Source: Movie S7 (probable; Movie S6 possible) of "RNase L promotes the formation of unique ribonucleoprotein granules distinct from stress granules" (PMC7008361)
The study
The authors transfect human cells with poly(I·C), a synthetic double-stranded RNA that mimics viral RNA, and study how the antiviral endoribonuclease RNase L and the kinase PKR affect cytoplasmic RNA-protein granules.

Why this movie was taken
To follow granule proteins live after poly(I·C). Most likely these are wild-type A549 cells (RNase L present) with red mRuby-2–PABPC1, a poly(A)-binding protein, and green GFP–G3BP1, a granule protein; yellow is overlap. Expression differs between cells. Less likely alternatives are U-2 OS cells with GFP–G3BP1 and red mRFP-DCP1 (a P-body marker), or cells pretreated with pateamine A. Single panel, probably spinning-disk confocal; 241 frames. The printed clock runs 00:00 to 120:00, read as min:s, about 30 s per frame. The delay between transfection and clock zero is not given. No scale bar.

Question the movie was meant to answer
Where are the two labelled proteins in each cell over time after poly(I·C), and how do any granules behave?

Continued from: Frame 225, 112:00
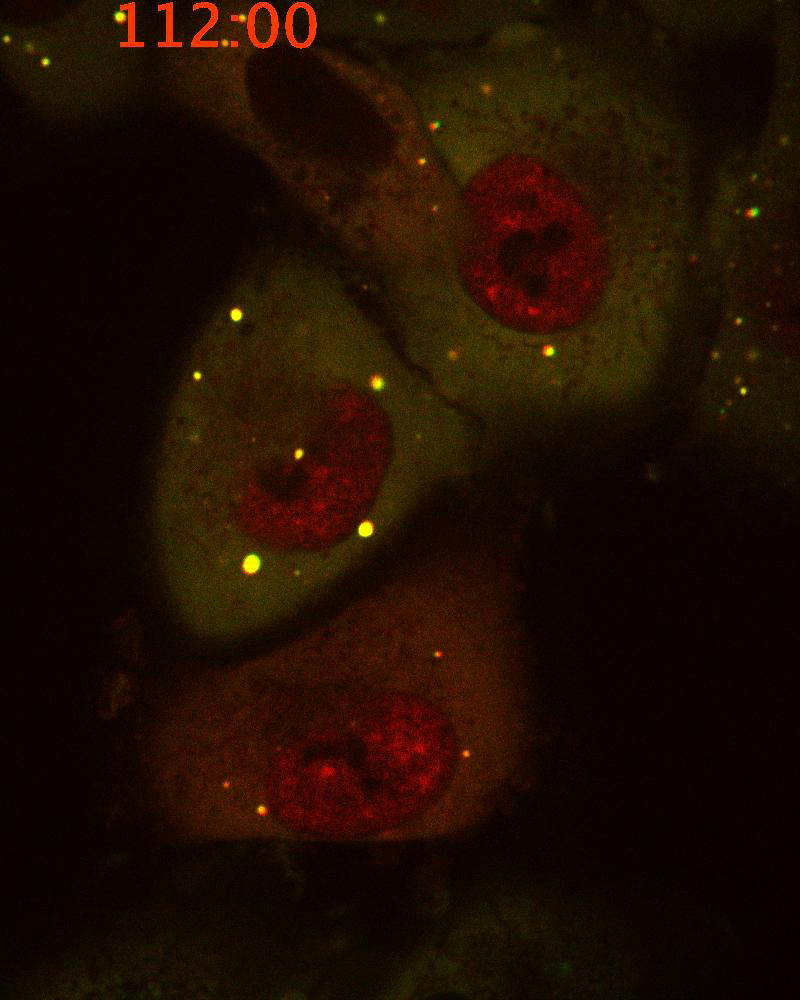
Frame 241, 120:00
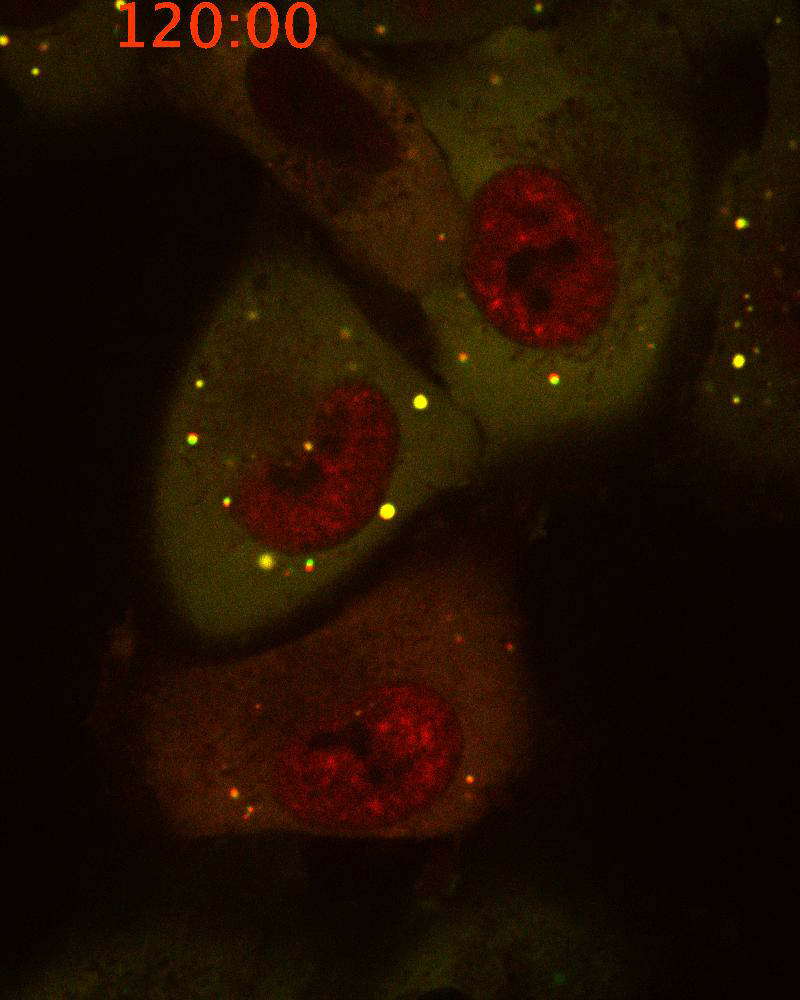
By the end of the movie, the main cells have settled into an RNase L-like state: presumed PABPC1 is concentrated in the nucleus, while G3BP1 stays in the cytoplasm and in compact condensates. The upper-right nucleus is still gaining signal in distinct patches around spared, nucleolus-like areas. The elongated top cell is following: its nuclear PABPC1 is now about two-thirds above its level before granules appeared, without any G3BP1 rise, although the nucleus remains much darker than its cytoplasm. A few granules persist inside it. It is a late responder and not a cell that escaped the response.

In the middle cell, no fusion is clear. The granule beside the nucleus moves up the margin until about 115:00, hovers, then moves back down after 118:00, which suggests wandering rather than directed transport. The one at the nuclear tip nearly vanishes at 117:30, then is sharp and farther from the nucleus by 120:00. The largest dims, recovers and dims again within minutes, too fast and reversible for dissolution; depth movement fits better.

The gap beside the middle cell's upper-right border widens, probably through weakened contact or local retraction. Without an RNase L-deficient comparison or an mRNA measurement, the RNase L attribution remains an inference.

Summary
Cells sensing double-stranded RNA can activate RNase L, which degrades cytoplasmic mRNA; PABPC1 loses its poly(A) anchors and enters the nucleus, while G3BP1 stays cytoplasmic and small bodies rich in both proteins condense [PMC11234502, PMC3192849]. The movie fits this sequence, although neither RNase L activity nor mRNA was measured. At 00:00, the three main cells already hold compact granules carrying both markers, and their nuclei exclude most of both proteins. Presumed PABPC1 rises in nuclei by 15:30, first in the lower cell. It matches the cytoplasmic level there at 53:30 and in the other two main cells at about 90:00–100:00, and forms patches around spared, nucleolus-like areas. G3BP1 shows no matching rise. Two more cells respond during the movie: the upper-left neighbour assembles granules from about 73:00, and the elongated top cell from about 93:00, with nuclear PABPC1 rising from about 102:00–104:30. Granules wander, collide and fuse, rounding up within minutes (17:00–23:30, 66:00–67:00, 77:00–78:30, 88:30–91:00). They stay compact, and many apparent disappearances reverse, as expected for bodies crossing the focal plane.

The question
The movie answers this well for localisation: both markers share cytoplasmic granules, then presumed PABPC1 becomes strongly nuclear while G3BP1 remains in cytoplasm and granules. Granules are mobile, compact, persistent and liquid-like; pairs fuse with their area or pooled volume roughly conserved. Assembly preceded the movie in the main cells but is seen in the upper-left and elongated cells, where it starts as tiny dispersed bodies. Fewer granules are in focus late in the upper-right and lower cells; fusion, loss and depth movement cannot be separated. Marker identity is inferred, although nuclear accumulation suits PABPC1 better than DCP1. Companion movies of the study show a single label becoming nuclear in most cells in one and staying cytoplasmic with granules in others, but their conditions are not stated here. RNase L dependence needs a knockout comparison.

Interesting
1. The elongated top cell responds more than an hour late, and in it the order is visible: granules from about 93:00, nuclear PABPC1 about ten minutes later. A delayed, switch-like start in each cell would explain the mixed field. The order is clear in this one cell, its cause unknown. Test: single-cell timing of mRNA loss against granules and import, with labelled poly(I·C).

2. The three main cells begin with granules of similar size, but only the middle cell keeps large ones. G3BP1 supply alone does not explain this, because the upper-right cell has as much cytoplasmic G3BP1 as the middle cell yet retains small, few in-focus granules. Remaining RNA, fusion history or depth may matter. Confidence is low with so few cells. Test: granule volumes in z-stacks with poly(A) RNA per cell, and endogenously tagged protein.

3. Nuclear PABPC1 becomes patchy and spares nucleolus-like areas. RNase L activation blocks mRNA export and traps mRNA in nuclei [PMC8177694], so PABPC1 may collect on retained poly(A) RNA or at speckles, though chromatin exclusion could also shape the pattern. The pattern is certain, its identity is not. Test: poly(A) FISH with SON, fibrillarin and DNA stains, plus an RNA-binding-deficient PABPC1.

